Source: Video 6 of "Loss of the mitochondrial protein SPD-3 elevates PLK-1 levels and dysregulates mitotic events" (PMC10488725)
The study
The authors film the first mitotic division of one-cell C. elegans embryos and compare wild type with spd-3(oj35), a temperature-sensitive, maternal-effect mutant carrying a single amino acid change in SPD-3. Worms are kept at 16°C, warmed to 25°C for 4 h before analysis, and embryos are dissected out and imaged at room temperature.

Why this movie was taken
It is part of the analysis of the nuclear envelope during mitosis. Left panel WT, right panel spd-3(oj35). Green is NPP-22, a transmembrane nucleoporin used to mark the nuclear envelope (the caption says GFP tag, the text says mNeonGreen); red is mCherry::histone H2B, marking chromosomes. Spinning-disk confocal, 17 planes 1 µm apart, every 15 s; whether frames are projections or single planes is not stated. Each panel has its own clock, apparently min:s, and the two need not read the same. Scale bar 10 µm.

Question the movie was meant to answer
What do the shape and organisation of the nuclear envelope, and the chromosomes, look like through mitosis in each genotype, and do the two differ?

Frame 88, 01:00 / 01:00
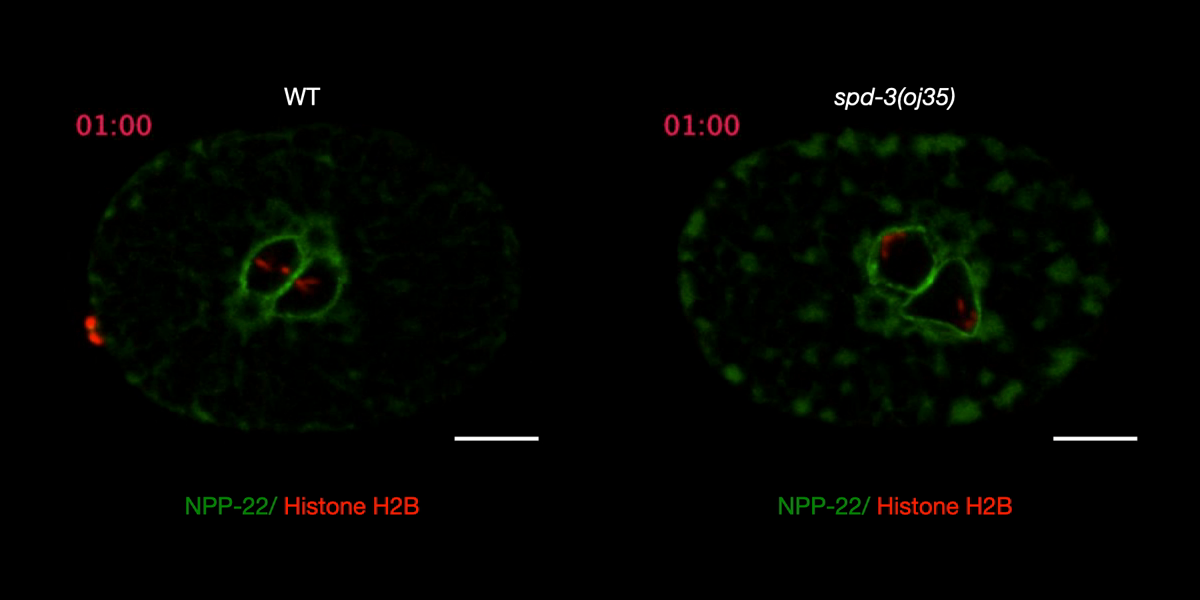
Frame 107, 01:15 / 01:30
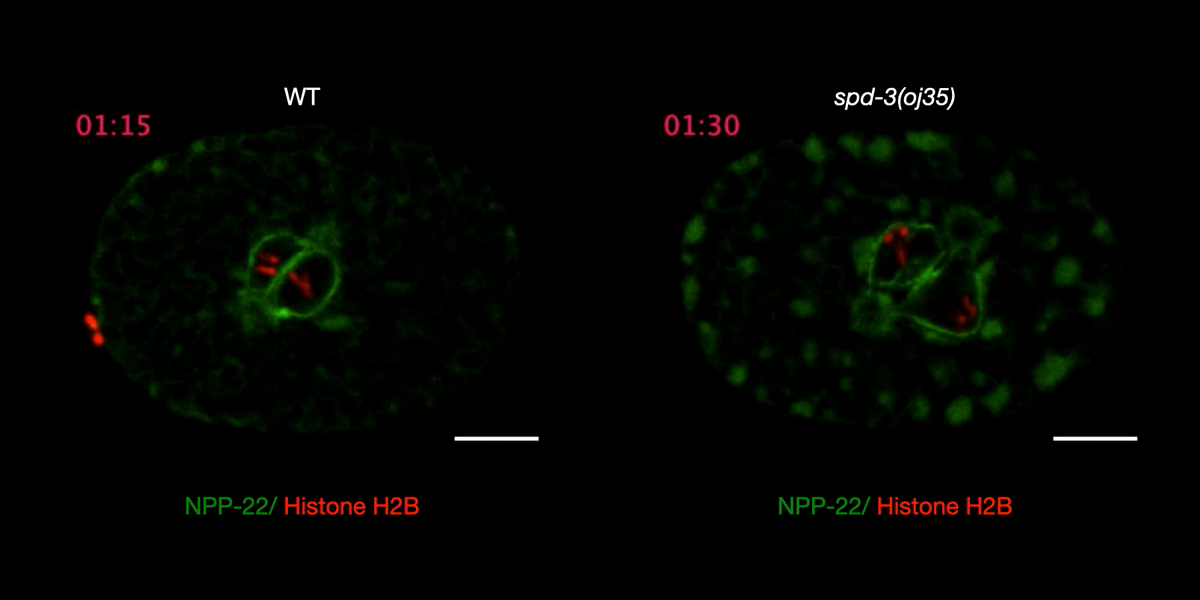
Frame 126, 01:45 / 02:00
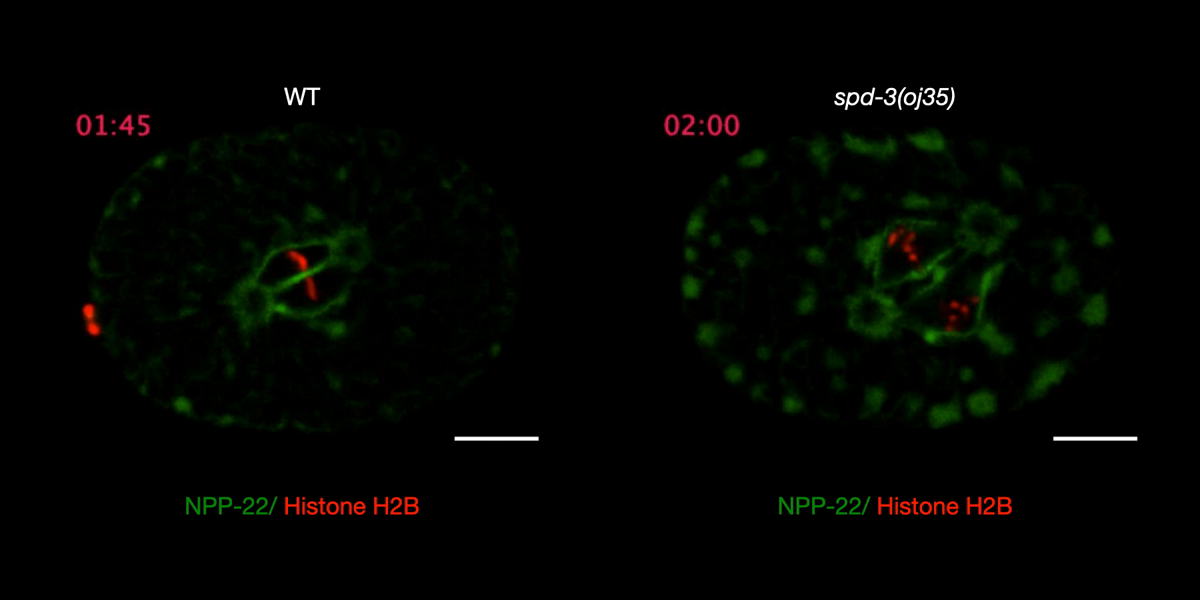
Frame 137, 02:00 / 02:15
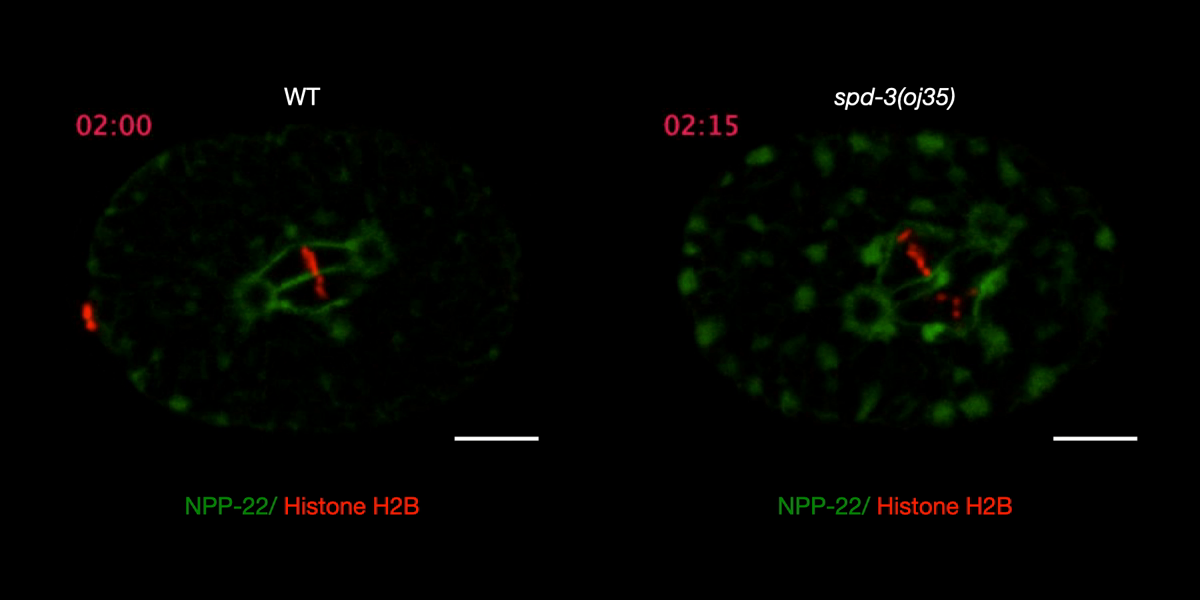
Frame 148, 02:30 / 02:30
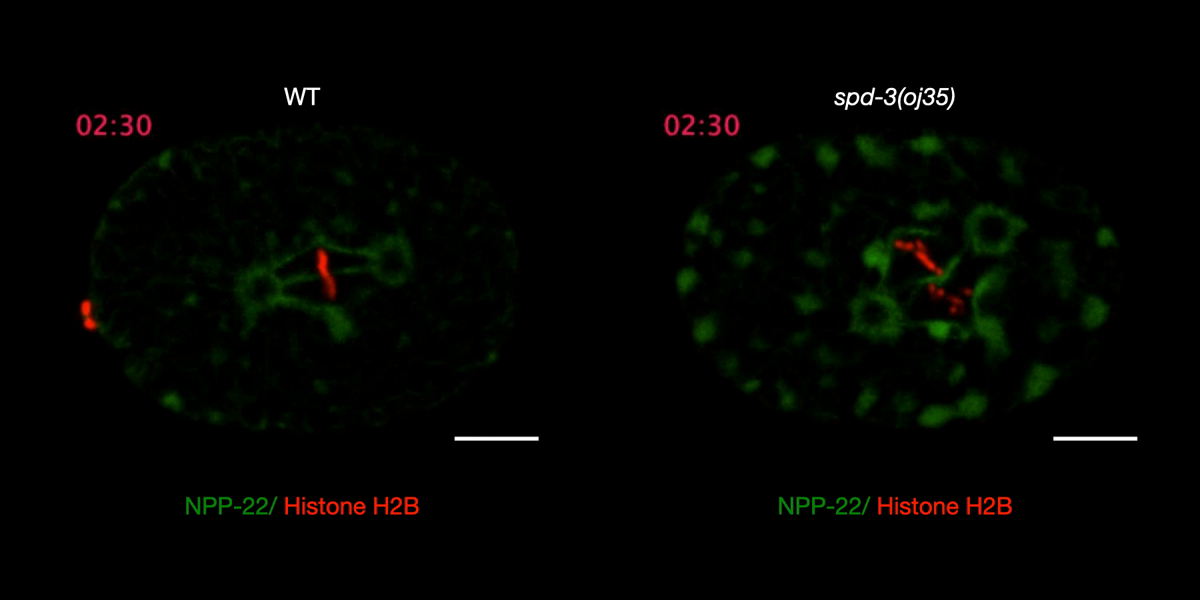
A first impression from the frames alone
Spindle poles overshoot before the chromosomes join, then are drawn back. Seen: pole spacing rises from about 12 to nearly 18 µm by 02:15, then falls to 15 µm by 03:15 as the sets join. Wild type shows no such reversal. Established: a bump in pole separation accompanies late load-bearing kinetochore attachment. Inference: outward pulling works early and is unopposed until chromosomes of both sets link the poles. That separates a late-attachment defect from a simple loss of pulling force. Recovery to a stable 15 µm before anaphase suggests that attachment is slow rather than absent.

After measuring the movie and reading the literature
Spindle poles separate, then draw back
In worm embryos with a faulty SPD-3 protein, the two ends of the division spindle moved apart while the mother's and father's chromosomes lay apart and then came back by about 1.5 to 3.5 micrometres before division (three of three untreated embryos measured, one of them weakly).

What cannot be tested should come first: these movies have no kinetochore or tension marker, no depth information on the poles and no change in cortical pulling. The mechanism is therefore inference.

The movement is real. In Video 6 the spd-3(oj35) poles go from 12.5 to 18.1 µm by 02:15 and return to 14.6 µm within about 75 s, before anaphase; by eye, 17.5 to 14.7. Both centrosomes stay as near-complete rings in a thin section, so tilt is unlikely. The untreated mutant reversal is clear in 2 of 3 embryos (Video 6; V2, 16.9 to about 15 µm) and weak in the third (V5, 16.3 to 14.8, one aster out of focus).

"Wild type shows no such reversal" is true for Video 6 only. Three of three wild-type panels in V2/V3 dip by 0.9-1.7 µm, earlier. In V2 the mutant's poles are also hardly wider than wild type at the same clock time. What remains different is the lateness, and in Video 6 the size.

In Video 6 the turn accompanies the meeting of the chromosome sets: the gap falls from 10.5 to 2.8 µm by the peak and to 0.6 µm soon after. Poles and chromosomes come closer in two of two embryos measured, about 9.7 to 7.7 µm in Video 6, which fixed-length fibres could not do while the poles approach.

Other measurements disagree with a simple rule. In V2 pole growth stopped with the gap still 9.8 µm and stayed flat for about a minute, with tubulin bundles reaching both sets. So outward movement was not unopposed until joining. With Mad2 depleted the gap narrowed below 2 µm without any reversal and poles reached 24 µm, though anaphase overlaps. With Mad3 depleted poles fell from 19.9 to about 17-18 µm, noisily, starting while chromosomes were still spread. That is one of two RNAi mutants, one embryo each.

My anaphase-onset lengths are about 2 µm above the paper's in both genotypes, unexplained.

Late load-bearing attachment is still the likeliest account, at about even odds, because nud-2 and rod-1 embryos give the same premature separation and recovery and BUB-1 depletion a 'bump'. The source paper plots length only at anaphase onset; its Figs 1D and 2A show wide then closer poles without remark. Fig S7, another NPP-22 figure, was not opened. This is a known behaviour in a new mutant, worth a note: a single time point at anaphase onset misses the earlier rise and fall.

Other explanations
1) Tilt or focus: ~5% for Video 6 (both rings in plane); more possible in the V2/V3 projections, and Mad3(RNAi) rotates late. 2) The ordinary wild-type dip, delayed and somewhat larger: ~20% as the whole account; 3 of 4 wild-type panels show a dip, so it is a serious rival or the same process. 3) Outward pulling weakens with time (paper's Fig S9 caption: less dynactin DNC-2): ~12%; Mad2(RNAi) poles kept separating, against it, but pulling was not perturbed. 4) Membrane or lamin remnants as an elastic tie: ~8%; poles retract as membranes vanish, though strands remain. 5) Rotation towards the long axis during the fall (34 to 17 degrees): ~5%; more room predicts lengthening.

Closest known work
PMC5818066 (opened, passages), nearest: nud-2 null and rod-1(RNAi) zygotes separate poles prematurely, start to recover ~100 s after NEBD and match controls by anaphase, read as delayed load-bearing attachment. Same shape and logic. Left as new: the spd-3(oj35) case, with two widely separated parental sets and shortening relative to an earlier peak. PMC6303103 (opened, passages): BUB-1 depletion gives a 'bump' with a congression pause, same reading. PMC8956289 (opened, passages): wild-type centrosome distance rises steadily from 80 s before anaphase; no overshoot in spd-3. PMC10488725 (source): anaphase-onset length only in the parts read.

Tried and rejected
Tilt artefact in Video 6 (ring sizes argue against); repeated frames (each refresh counted once); passive geometry with fixed-length fibres (opposite sign); V3 untreated as a repeat (same embryo as V2); V4 and V7 as tests (too short; no poles). V5 kept only as weak. Withdrawn after rechecking: that poles turn exactly when the gap closes in all embryos, that Mad2(RNAi) simply supports the idea, and that over-long spindles are general. The V2/V3 gap metric depends on a red threshold and omits pixels near poles; late Mad2 values are dimmed and overlap anaphase.

